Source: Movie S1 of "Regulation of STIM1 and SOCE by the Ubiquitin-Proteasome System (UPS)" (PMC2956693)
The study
The authors characterise STIM1, a calcium sensor protein of the endoplasmic reticulum (ER), in cultured rat neurons, and test in HEK293 cells how the ubiquitin-proteasome system relates to STIM1 and to store-operated calcium entry.

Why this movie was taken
It is part of the description of STIM1 in neurons. Dissociated rat hippocampal neurons (18 days in vitro) were infected with Sindbis virus carrying STIM1-GFP and imaged live after 12 hours of expression. The single grey channel is STIM1-GFP; it shows where the protein is, not calcium level. Thapsigargin (TG, 2 µM), which blocks the pump that fills the ER with calcium, is used to empty the ER stores. Confocal images every 2 min; the printed clock runs from 0 to 38 min, and a red "+ Tg" label marks frames with the drug. The caption says TG was added at T = 0, but the first frame has no such label, so the exact moment of addition is uncertain. One long strip, probably the computationally straightened dendrite of the companion figure. Scale bar 10 µm.

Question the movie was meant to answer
Does the distribution of STIM1-GFP in a neuron change when thapsigargin is applied, and if so how, where and how soon?

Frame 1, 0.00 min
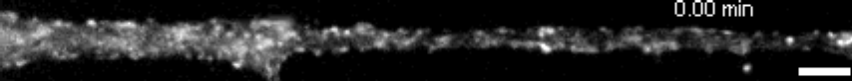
The dendrite's endoplasmic reticulum runs as a continuous membrane network from the thick part of the shaft, past what is probably a branch point, into the thinner process. It stores calcium that SERCA pumps load from the cytosol. STIM1 sits in this membrane with its calcium-binding EF-hand in the lumen. In non-neuronal cells, when luminal calcium falls, STIM1 loses its calcium, oligomerises and gathers where the ER lies close to the plasma membrane, where it opens Orai channels for store refilling. Thapsigargin blocks SERCA, so the ER's leak goes uncompensated and the store drains; the experiment asks whether neuronal STIM1 then regroups.

This frame carries no drug label, so I take it as the nearest thing to a resting state. STIM1-GFP fills the shaft along its whole visible length, as expected for a protein spread through dendritic ER. It is not smooth: the wide part has a mottled interior, and brighter grains already lie along the edges and in the thin process. Those may be dense ER, clustering from viral overexpression, or some STIM1 already active, so new puncta must be judged against this grainy baseline. One isolated spot beside the thin shaft could be ER in a spine, but a single frame cannot show that.

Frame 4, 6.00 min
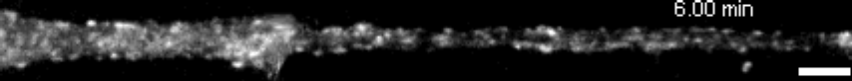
The dendrite's ER keeps remodelling while STIM1 stays spread through it, with no net regrouping over these six minutes. Inside the wide shaft the STIM1-GFP mottling rearranges between frames, probably because ER tubules and sheets shift on the cytoskeleton or through the focal plane, but no puncta build up. Several grains along the shaft's margins and a bright pair in the thin process hold their places, so they sit on steadier ER, possibly at plasma-membrane contacts. A distal grain seen at 0 and 2 min is gone by 4 min.

The drug label is still absent, so this looks like baseline. If thapsigargin really went in at 0 min, STIM1 here is responding slowly: non-neuronal cells usually form puncta within minutes of store depletion.

The isolated spot stays beside the shaft throughout, bending slightly at 6 min. It is therefore a lasting structure, consistent with spine ER, though no neck is visible.

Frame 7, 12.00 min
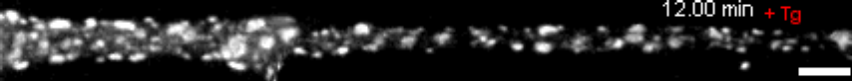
STIM1 now regroups from a spread-out pool into discrete puncta along the whole visible dendrite, as expected if thapsigargin has drained the ER and calcium has come off STIM1's EF-hand. The drug label first appears at 8 min, when STIM1-GFP still looks like baseline. At 10 min the marginal grains are slightly sharper, and by 12 min large puncta line both edges and stud the shaft's interior while the signal between them dims by about a quarter in the wide shaft and more in the thin process. Total signal rises only a few per cent, so this is mainly gathering of existing protein, not new synthesis. The delay then the sharp jump suggest a threshold, probably cooperative oligomerisation once luminal calcium is low enough.

Several puncta grow where steady grains already lay, including the thin-process pair, supporting the idea that these were ER–plasma membrane contacts. Interior puncta could be contacts on the dendrite's upper or lower surface. ER fragmentation could also break up the signal, but in cultured hippocampal neurons a lower dose of thapsigargin did not fragment the ER within an hour (PMC2668765), so it is the less likely reading.

If the drug went in just before its label appeared, sharpening begins within about 4 min and full clustering is present within about 4–6 min, so the response is not unusually slow.

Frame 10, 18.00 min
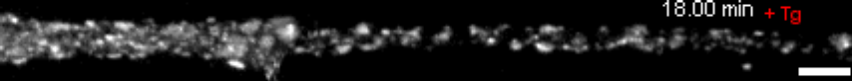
STIM1 stays clustered until 16 min; at 18 min the pattern changes abruptly, but the change looks more like a new optical section than STIM1 leaving its clusters. From 12 to 16 min the puncta keep their places with little change, so the regrouping had largely reached a plateau within one frame of its jump. At 18 min the wide shaft's puncta dim sharply and fine STIM1-GFP mottling shows between them. The thin process keeps most of its puncta, though dimmer, and one marginal cluster near the branch stays bright.

Dispersal inside the ER would move STIM1 without removing it. Instead, total signal falls by about a quarter or more in one frame along the wide shaft, the thin process and even the isolated spot, and the dendrite's outline narrows by about a tenth, while fine texture stays sharp. A shift of the focal plane away from the dendrite's mid-level explains all of this, because marginal puncta would then drop out of view. Some real dispersal cannot be excluded, but refilled stores are an unlikely cause, since thapsigargin blocks SERCA almost irreversibly. The rounded interior bodies near the branch, microns across and so large for simple contact puncta, fade without losing their outlines.

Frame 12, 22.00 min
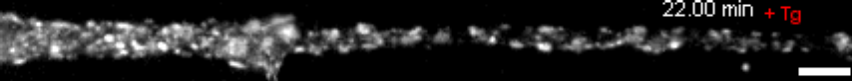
STIM1's large marginal clusters are least visible at 20 min and begin to reappear by 22 min, so the dendrite is not in a steady, half-dispersed state. The overall signal and the shaft's apparent width climb back together from their low at 18–20 min, which fits a focal plane drifting back toward the mid-level; a limited, real loosening of clusters remains possible. Meanwhile small bright STIM1-GFP puncta stand out inside the wide shaft at 20 and 22 min, set in fine mottling. They may be contacts on the dendrite's upper or lower surface, now seen face-on. Some STIM1 is thus probably still clustered, as expected if SERCA remains blocked and the store empty.

The views near the branch also change and return. A rounded body gives way at 20 min to an irregular mesh with a bright streak and is compact again at 22 min, while the bright marginal cluster dims at 20 min and partly recovers at the same place. Such a quick return at fixed sites does not require the ER to break up and rejoin. In the thin process, most clusters keep their places.

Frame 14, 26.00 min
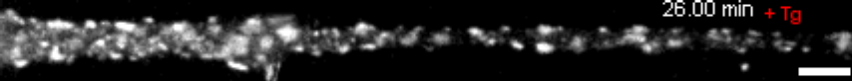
STIM1's clusters come back into view at the dendrite's edges. By 24 min, STIM1-GFP brightens in flattened patches a few microns long along the wide shaft's margins, in the cluster beside the branch and in the thin process's paired puncta. Most persist and strengthen at 26 min. An interior cluster also lengthens toward the lower margin. Mottling still fills much of the shaft, and contrast between clusters and gaps stays below that at 12–16 min.

The patches return largely to the sites they held at 12–16 min, while total signal and the dendrite's apparent width also return close to their 16 min values. Clusters that had truly dissolved could be recaptured at the same ER–plasma membrane contacts under continued thapsigargin, but the shared recovery of brightness, width and position is more simply explained by the focal plane returning to clusters that had been there throughout. The mottling that remains leaves room for some STIM1 having moved back into the wider ER. Patches elongated along the surface suit cortical ER better than rounded ER fragments, though no membrane marker confirms this.

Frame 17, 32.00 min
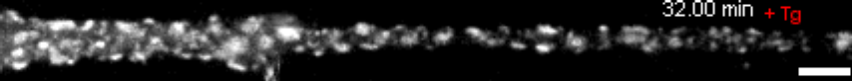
STIM1 settles into a steady clustered state: the flattened patches along the wide shaft's edges mostly hold their places through 32 min, as do the paired puncta in the thin process. This stability supports ER held at plasma-membrane contacts while thapsigargin keeps the store empty, though no membrane marker shows the contacts directly.

The clusters are not rigid. Near the wide end, one compact cluster at the lower margin loosens into a broader, dimmer patch by 32 min, while the patch on the opposite margin stays bright. Deeper in the shaft, fine STIM1-GFP mottling changes between frames, but the brighter interior clusters last about as well as the marginal ones, so some of them may be held at contacts on the upper or lower surface.

The isolated spot loses more than half its signal between 28 and 30 min and keeps fading at 32 min, while nearby clusters in the thin process keep about the same brightness. The loss is therefore local to that structure. If it is a spine, ER carrying STIM1 may be withdrawing from it, as spine ER commonly comes and goes in cultured hippocampal neurons (PMC4237958), or the spine itself may be tilting out of focus.

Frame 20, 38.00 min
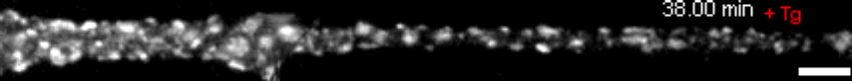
STIM1 stays clustered to the end of the recording, as expected if thapsigargin still keeps the ER from refilling. STIM1-GFP patches along the wide shaft's edges, the cluster beside the branch and the thin process's paired puncta mostly hold their places, with only modest brightness changes. The isolated spot keeps fading and is gone by 38 min, so whatever held STIM1 there has emptied, retracted or left the focal plane.

Some clusters keep reshaping. The lower-margin cluster near the wide end curves into a bright arc and by 38 min wraps most of the way round a darker centre, a loop roughly 4–5 µm across. ER folding around another organelle, or a cortical ER sheet with a gap in it, could give this shape. The roughly 4 µm body near the branch stays a rounded, mottled mass whose texture shifts between frames. It is too large for a single contact punctum, but could be clustered contacts or an expanded cortical ER sheet seen face-on; in fibroblasts, STIM1 expression and thapsigargin together enlarge cortical ER (PMC4406124).

Overall, STIM1 regroups within about 4–6 min of the drug's apparent addition, along the whole visible dendrite, and the clusters last. Without an untreated control or a membrane marker, neither drug causation nor contact formation is proven.

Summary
STIM1 senses calcium inside the dendrite's ER. SERCA pumps fill this store; thapsigargin blocks them, so leak empties it. In non-neuronal cells, calcium-free STIM1 then oligomerises and gathers at ER–plasma membrane contacts, where it opens Orai channels. Cultured rat neurons expressing tagged STIM1 with ORAI1 also form puncta after thapsigargin (PMC3082561).

From 0 to 6 min, STIM1-GFP spreads along the whole visible dendrite, though already grainy at its edges. The drug label appears at 8 min with little change, and grains sharpen slightly at 10 min. By 12 min, STIM1 has regrouped into large puncta along the margins and inside the shaft while the signal between them dims and the total barely rises, so existing protein has gathered. The pattern holds to 16 min. At 18–22 min the clusters look weaker, but total signal drops by about a quarter or more along the whole dendrite and its outline narrows, which points to a focus shift more than dispersal. By 24–26 min brightness, width and the same clusters return together, and STIM1 stays clustered to 38 min while some clusters reshape. The store's calcium was not measured, so its emptying is inferred from the drug.

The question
Yes: STIM1-GFP changes from a grainy spread to discrete puncta along the whole visible dendrite, in both the wide shaft and the thin process. Comparing 0 with 12 min shows it best; the main jump falls between 10 and 12 min, 2–4 min after the first labelled frame, or 10–12 min after the caption's addition time. The 26 and 38 min frames show that clustering lasts; the weaker pattern at 18–22 min should not be read as recovery.

The movie answers the question only partly. That STIM1 redistributes, and where along the dendrite, is clear. The delay is uncertain, and without a vehicle control or membrane marker, neither drug causation nor ER–plasma membrane contact is proven. ER fragmentation is a less likely explanation, since a lower dose of thapsigargin did not fragment ER in cultured hippocampal neurons within an hour (PMC2668765).

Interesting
First, puncta grow where grains already lay before the label far more often than chance placement would give, including the paired puncta in the thin process. Pre-existing contacts may capture STIM1 (moderately sure). Labelling STIM1 alongside a contact marker, such as an extended synaptotagmin, before and after the drug would test this, at low expression to limit overexpression clustering.

Second, after the apparent weakening at 18–22 min, clusters reappear largely where they were. The simplest reading is that contacts held STIM1 throughout while the focus moved (fairly sure); some mottling stays brighter than at 16 min, so partial exchange with the wider ER is possible (low confidence). Z-stacks with a luminal calcium sensor and an inert ER marker would separate these.

Third, some STIM1-GFP structures are microns across: rounded bodies near the branch, and a marginal cluster near the wide end that curls around a darker centre by 38 min. They could be expanded cortical ER seen face-on, groups of contacts, or ER wrapping another organelle (fairly sure they are not single contact puncta; unsure what they are). Photobleaching a luminal ER marker would test continuity, and correlative electron microscopy would show structure.

